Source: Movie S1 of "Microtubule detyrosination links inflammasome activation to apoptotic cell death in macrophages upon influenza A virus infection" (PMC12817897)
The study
The authors infect THP-1 macrophages (human cell line, differentiated with phorbol ester) with influenza A virus, A/Puerto Rico/8/1934, at a multiplicity of infection of 10. They examine how individual infected cells die and what inflammasome signalling and microtubule modifications have to do with it.

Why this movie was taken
It is part of the basic description of how infected cells change shape over time. The cells stably express GFP-ASC. ASC is an inflammasome adaptor protein; its gathering into a compact speck is used as a sign of inflammasome activation. Grey is the label-free holotomographic image, whose contrast comes from refractive index differences; green is taken to be GFP-ASC. In the paper's related still figure a red arrowhead marks an ASC speck, presumably its meaning here too. Single panel. Imaging began 16 h after infection, at 37°C and 5% CO2, one frame every 5 min; the printed clock (hours:minutes) runs from 00:00 to 03:35. No scale is given for the movie.

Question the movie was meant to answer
How do the shape, the interior and the GFP-ASC signal of an infected macrophage change over time, and in what order?

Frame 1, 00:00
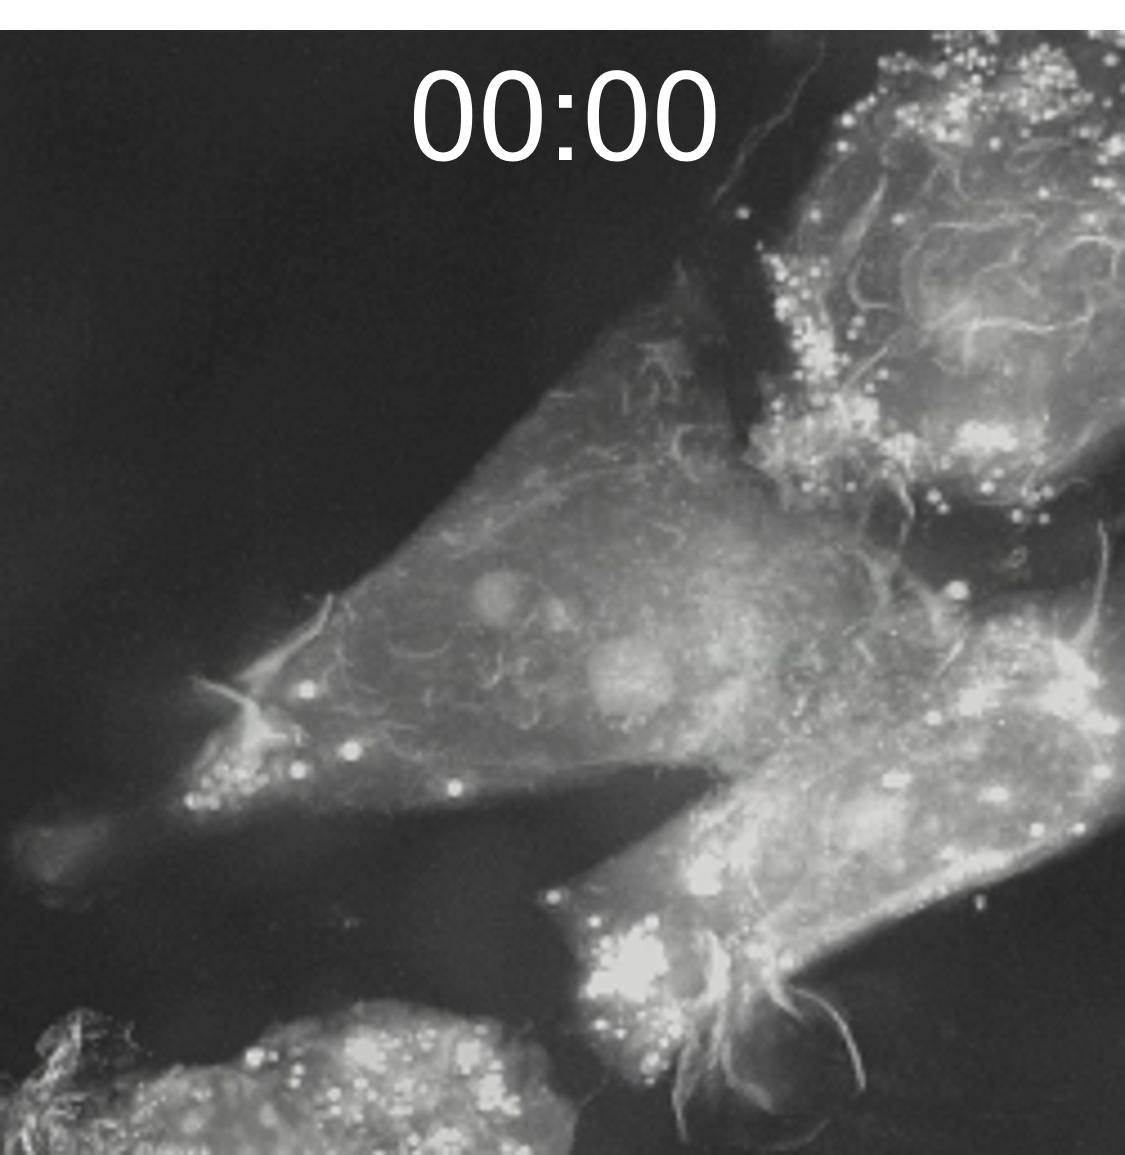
These are THP-1 macrophages, adherent phagocytes that patrol by ruffling and extending membrane and that sense infection through cytosolic receptors. Normally ASC is spread through the cytosol and nucleus. When a sensor such as NLRP3 fires, ASC polymerises within minutes into usually one speck, which activates caspase-1. Caspase-1 then matures IL-1β and cleaves gasdermin D, whose pores can lead to swelling and lysis. The movie asks whether and when this happens in an infected cell, relative to its changes in shape and interior.

At 16 h after infection at this high multiplicity, most cells are probably well into viral protein production, though nothing here labels virus. The central macrophage still looks alive and attached: it is flat and stretched between tapered ends, with a continuous edge and thin projections or membrane folds. The rounded dense bodies inside it are probably nucleoli, marking the nucleus, and the curved threads may be mitochondria or surface ridges. Its few highly refractile granules, probably lipid droplets, contrast with the crowded ones in its neighbours, so the cells already differ. I see no distinct GFP-ASC speck and no marker arrowhead, and the central cell shows no ballooning, so inflammasome assembly is not yet evident.

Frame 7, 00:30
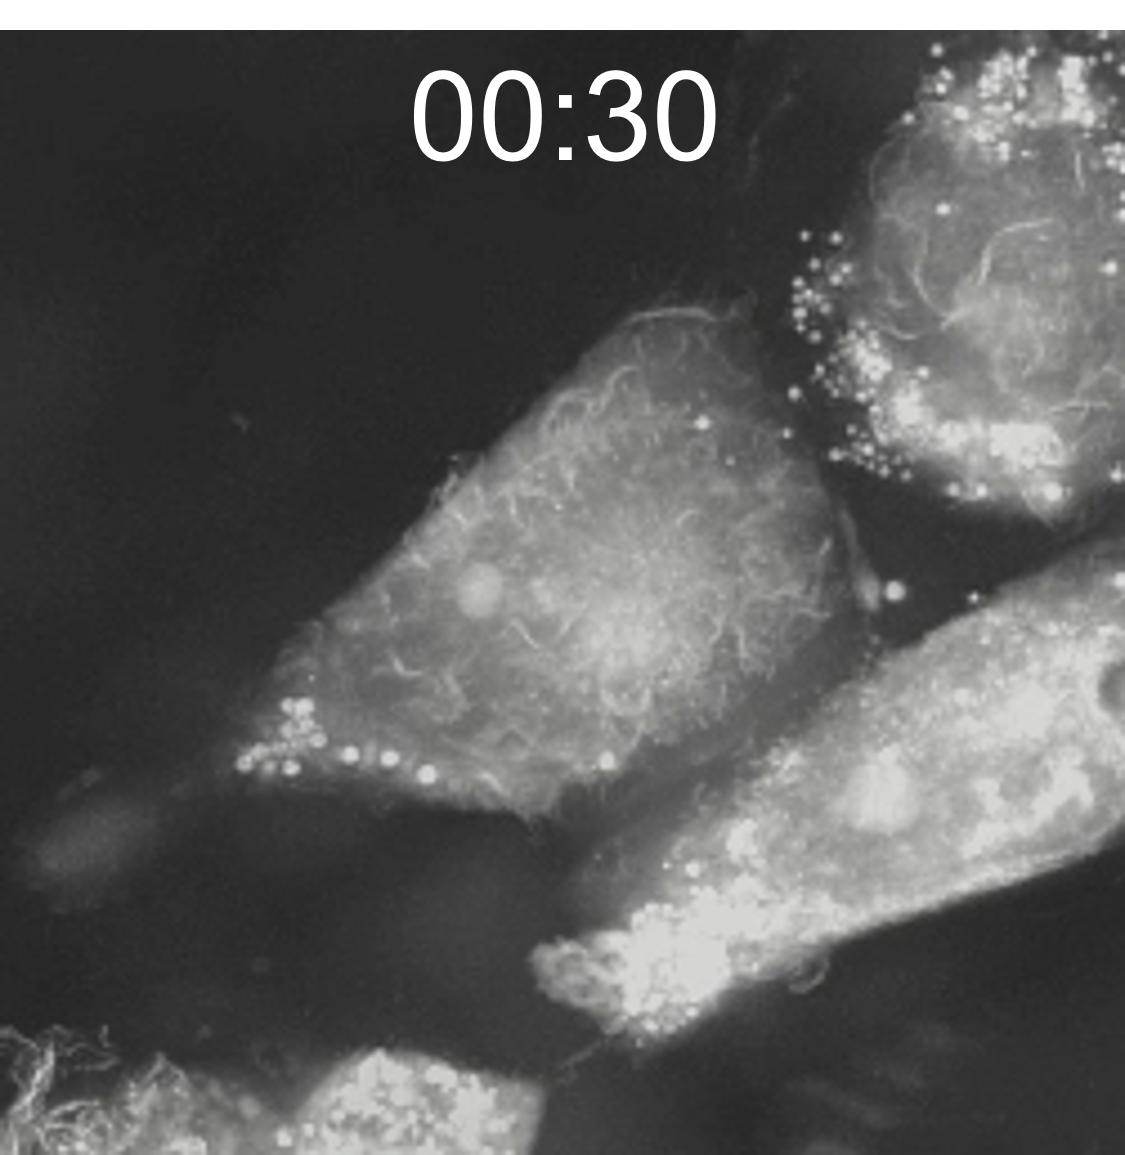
The central macrophage is pulling in its margins and growing more compact while still attached. Its pointed upper end becomes blunt, its lower-left tip draws back, and from about 20 min a gap opens between it and the elongated neighbour. Actomyosin contraction with loss of adhesions probably drives this; it could be early injury or ordinary macrophage movement, since both cells are motile. The central cell's middle turns denser and hazier, hiding one presumed nucleolus while another stays visible, as expected if the retracting cell thickens there. Short curved threads now crowd it, and some project past its edge, so many are probably surface folds or microvilli rather than mitochondria.

The neighbour throws out membrane loops that change within 5 min, so its actin machinery is still working. A low-index vacuole appears in it by 20 min, possibly a macropinosome. I see no GFP-ASC speck or ballooning, so the central cell's shape change begins without visible inflammasome assembly.

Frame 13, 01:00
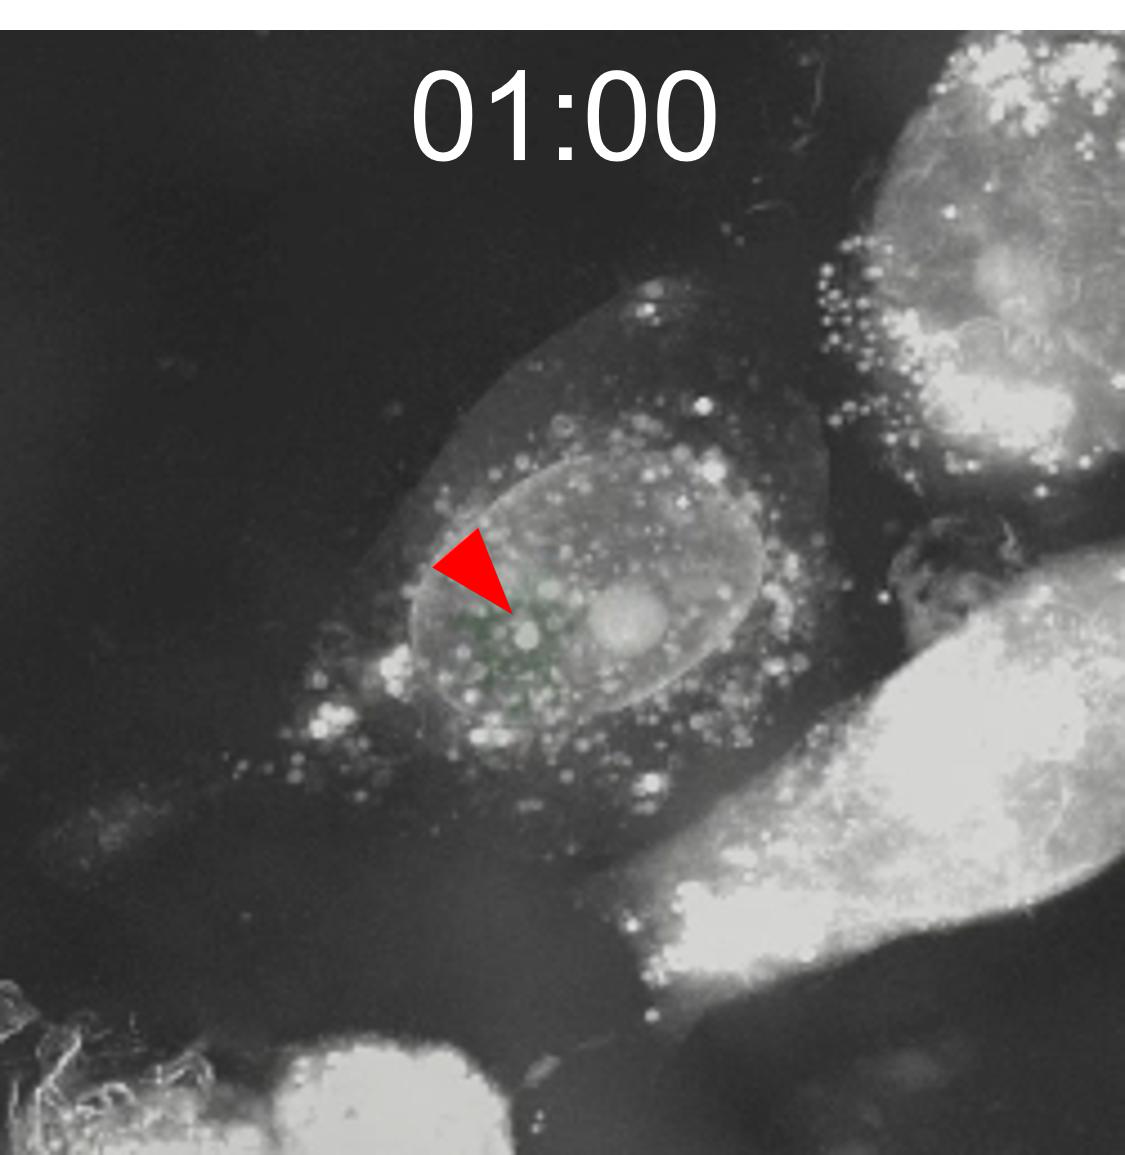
The central macrophage assembles an inflammasome and then rapidly swells and loses its dense cytoplasm, the order expected of pyroptosis. GFP-ASC is first detectable at 00:50, as a hazy patch (probably out-of-focus fluorescence) around a compact refractile dot, while the cell still keeps its shape and surface threads. By 00:55 the threads are largely gone, rounded granules fill the cell, the nuclear outline stands out, and pale membrane domes already lift off at its upper end and opposite edge. Visible swelling thus starts within one 5-min step of the first visible speck. By 01:00 the cytoplasm inside a larger dome has fallen further toward the refractive index of the medium, so water has entered, soluble protein has escaped, or both. Gasdermin D pores would explain this, but MLKL could too: in influenza-infected mouse macrophages it promotes NLRP3 activation through potassium efflux [PMC10127685], so a speck does not exclude it.

The nucleus persists but looks smaller by 01:00. Swelling may have smoothed out surface folds, while some granules may be rounded mitochondria. The earlier retraction preceded visible ASC assembly by at least 20 min. The elongated neighbour and the macrophage below it become much denser without a speck, by rounding up, by concentrating their cytoplasm, or both; the elongated one keeps ruffling.

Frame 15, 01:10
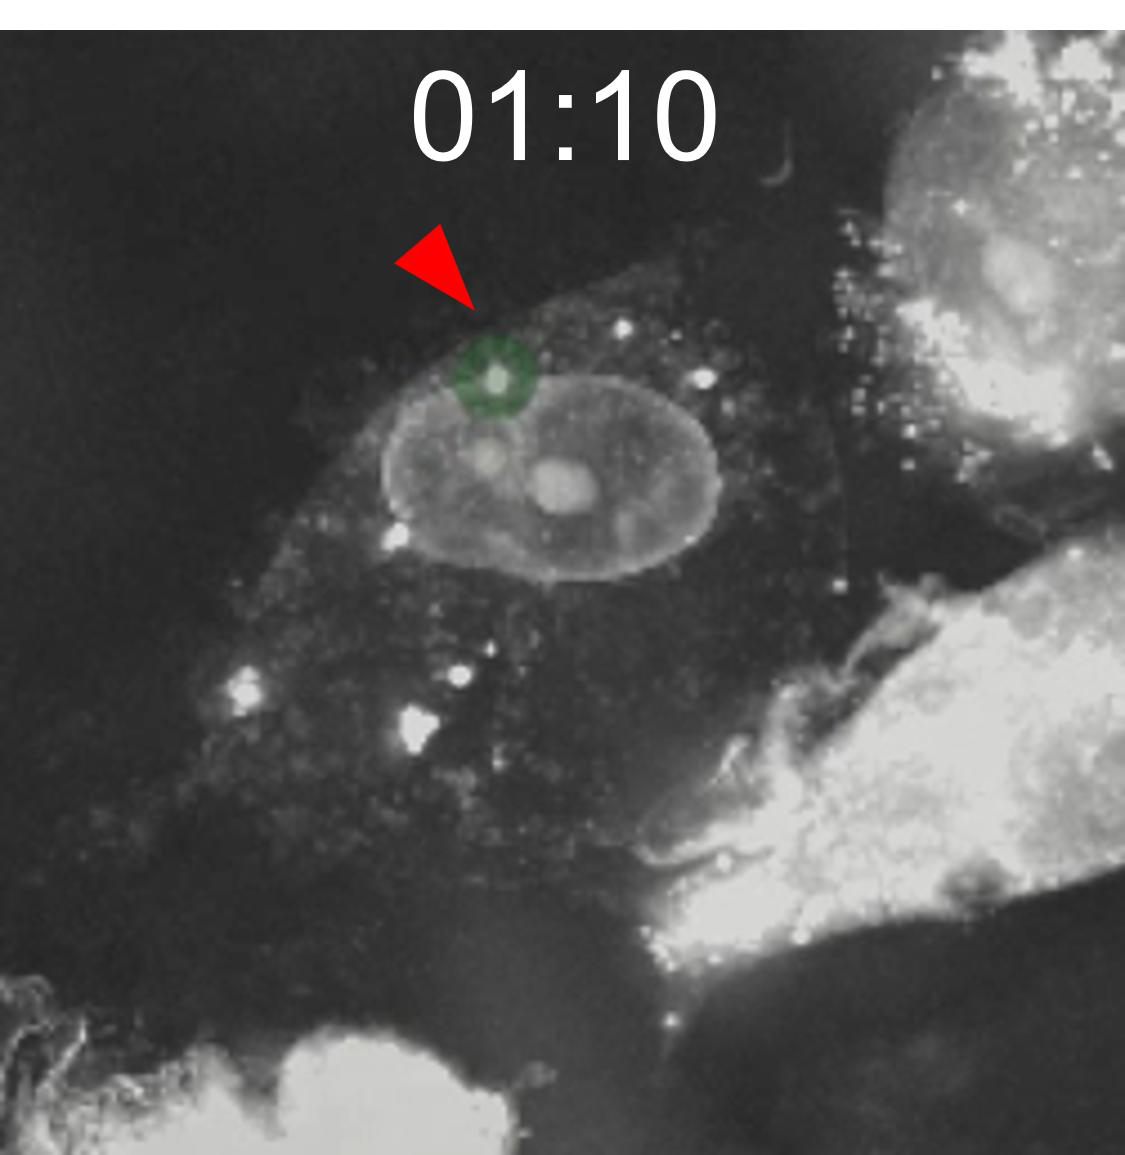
The lysed macrophage is now reduced to its insoluble and membrane-bound parts, while the ASC speck persists. GFP-ASC becomes a sharper, stronger signal around a compact refractile body, as expected of a dense polymer that stays behind when soluble protein escapes; further ASC recruitment or a move into focus could explain the brightening. By 01:05 the speck has gone from overlying the nucleus to its margin, and by 01:10 it lies just at the nuclear edge, so it is probably perinuclear rather than nuclear.

The rounded granules first scatter through the pale, enlarged cell body at 01:05, then mostly fade by 01:10. They probably swell and lose their contents, or drift out of focus; a few highly refractile ones, likely lipid droplets, resist. The nucleus shifts and shrinks in outline but keeps a continuous rim and two nucleoli, without the fragmentation typical of apoptosis.

The elongated neighbour remains alive: it shows vacuoles, then ruffles toward the corpse, perhaps macropinocytosis or probing before engulfment.

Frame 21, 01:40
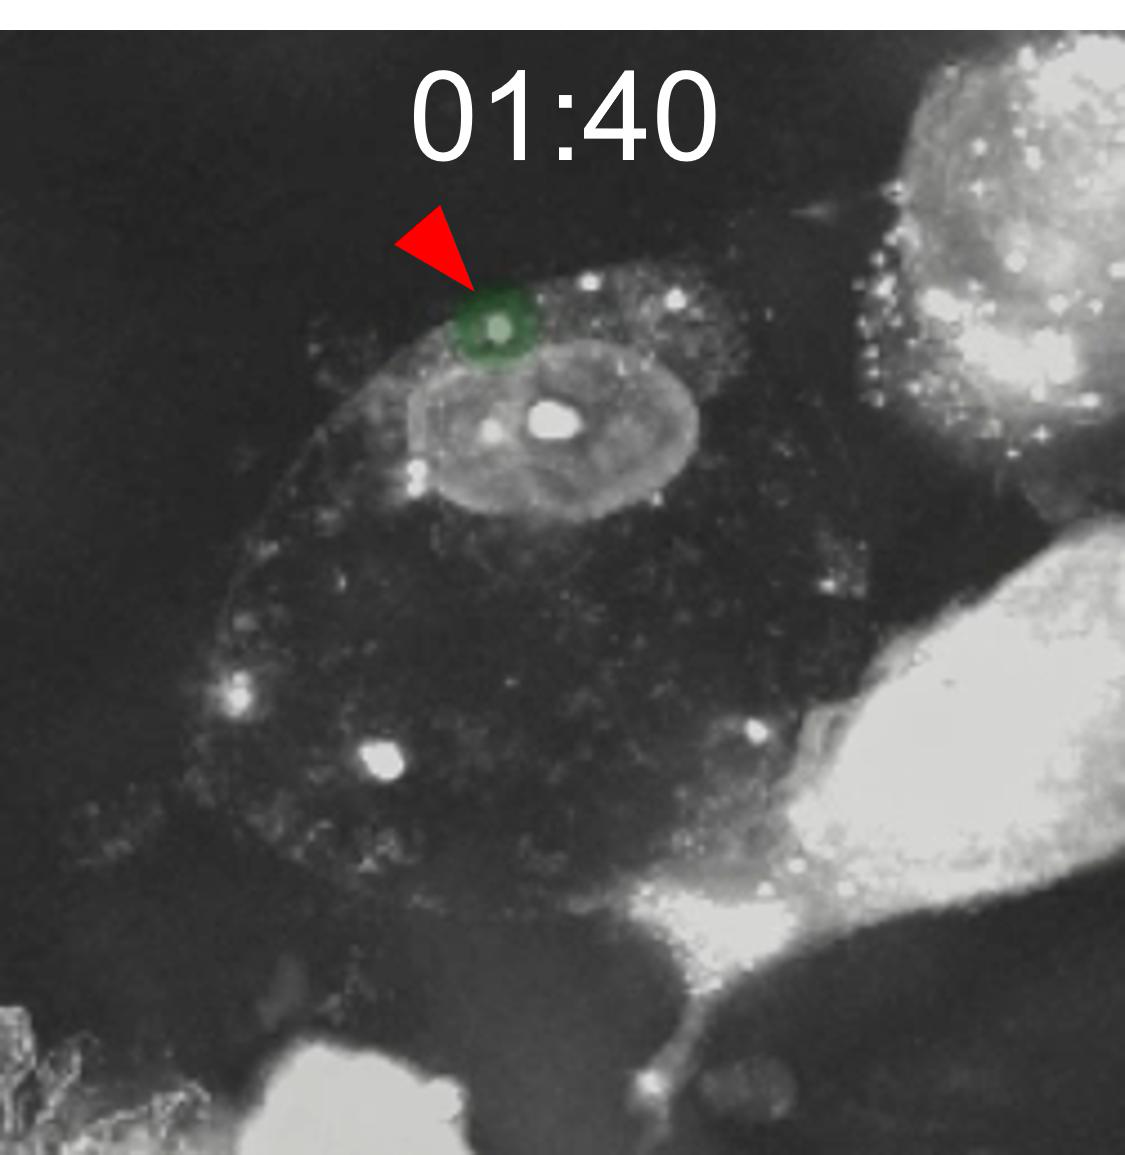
The dead macrophage settles into a swollen, fluid-filled ghost whose membrane still encloses its remains. Its lower body rounds out and a thin, nearly continuous outline emerges, so the membrane has not broken up on a large scale, though it has probably let soluble contents out. A refractile granule cluster wanders widely through the interior, reversing direction between frames, which suggests that little cytoskeleton is left to hold it. Granules at the left rim and nuclear edge stay put, probably tethered.

The ASC speck keeps a strong signal and shifts together with the nucleus, so it is probably anchored there, perhaps by remaining perinuclear filaments. The nucleus shrinks gradually without fragmenting, and its larger nucleolus turns denser, mainly by 01:15. Loss of nuclear protein and chromatin compaction could explain this. By 01:35 a faint curved membrane bows out below the nucleus, perhaps outer nuclear envelope or a vacuole beside it.

Two other macrophages change before any rupture: the one below the ghost is already a compact, very dense body, and the one on the opposite side is losing its surface threads and growing denser, mostly since about 01:00. Rounding up or loss of water could do this. The elongated neighbour is just as dense but ruffles on and off, with no speck and no engulfment, weakening my suggestion that it was preparing to eat the corpse.

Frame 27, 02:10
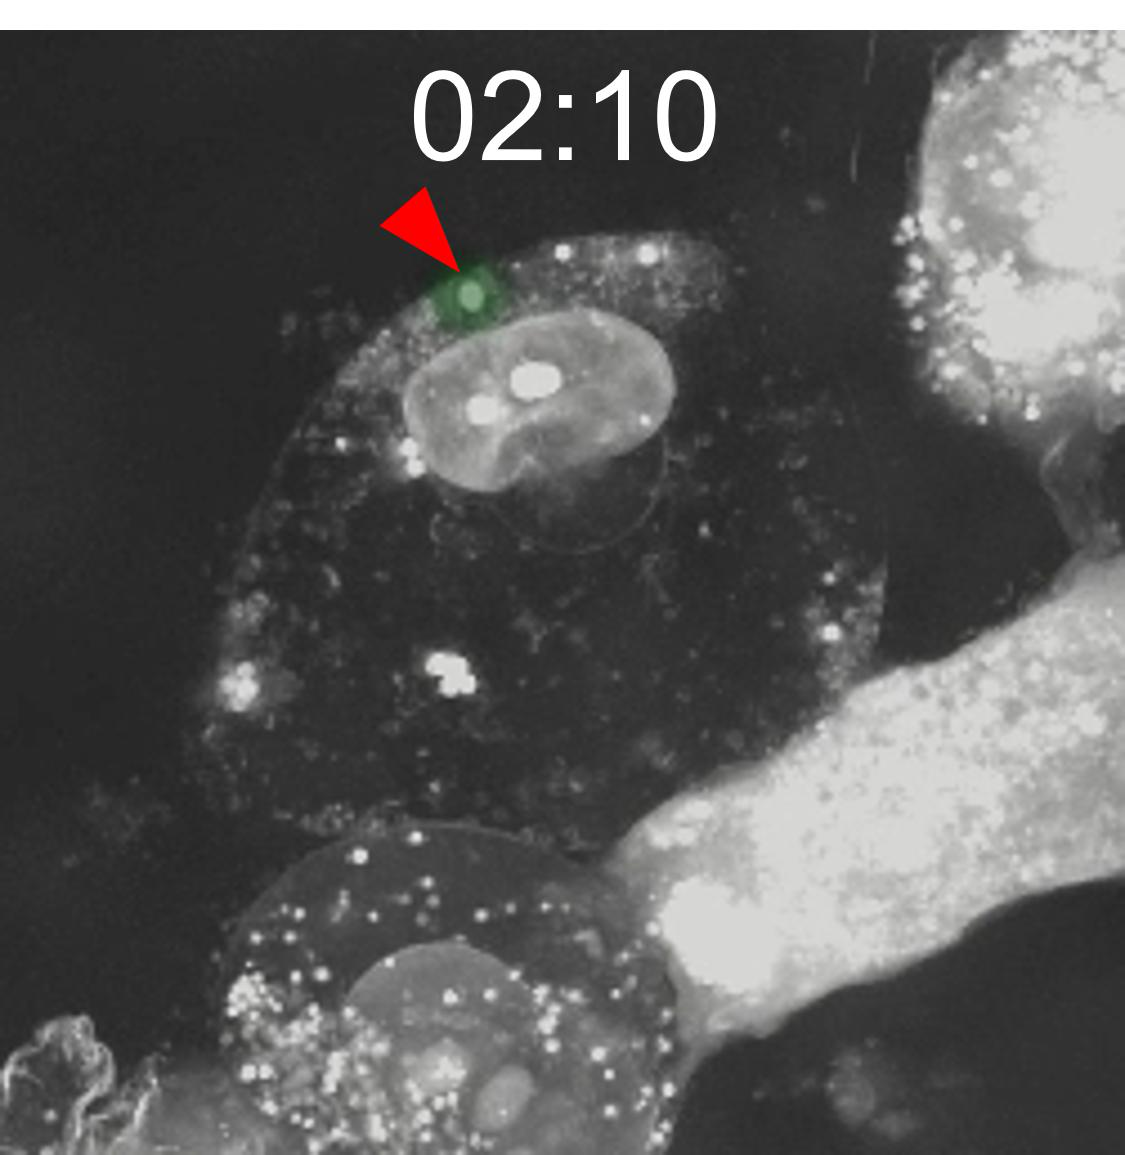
A second macrophage, below the corpse, now ruptures or becomes leaky. It is compact and very dense until 01:55, then by 02:00 it has swollen into a smooth dome with its nucleus and scattered granules exposed. Its cytoplasm keeps diluting to 02:10, much as in the first cell. I see no GFP-ASC focus in its visible part, but some of the cell lies outside the field, so this could be pyroptosis with an unseen speck or ASC-independent lysis, such as MLKL-driven necroptosis.

The swelling cell presses up the lower edge of the ghost. From 02:00 to 02:10 the ghost's nucleus and its ASC speck are displaced together, by nearly a tenth of the nucleus's length, while granules at the ghost's left rim barely move. The ghost is therefore a soft bag that passes pressure on to its contents, and the speck moves as one with the nucleus. The thin curved membrane below the nucleus is already a complete arc at 01:45, before this push, so the swelling neighbour did not create it. The denser nuclear body becomes indented on the arc's side from about 02:00, as the push begins. Pressure from below is therefore a likely cause of the dent, although chromatin condensing away from a lifted envelope remains possible.

The elongated neighbour withdraws its thin tail and broadens against both cells, still without a speck.

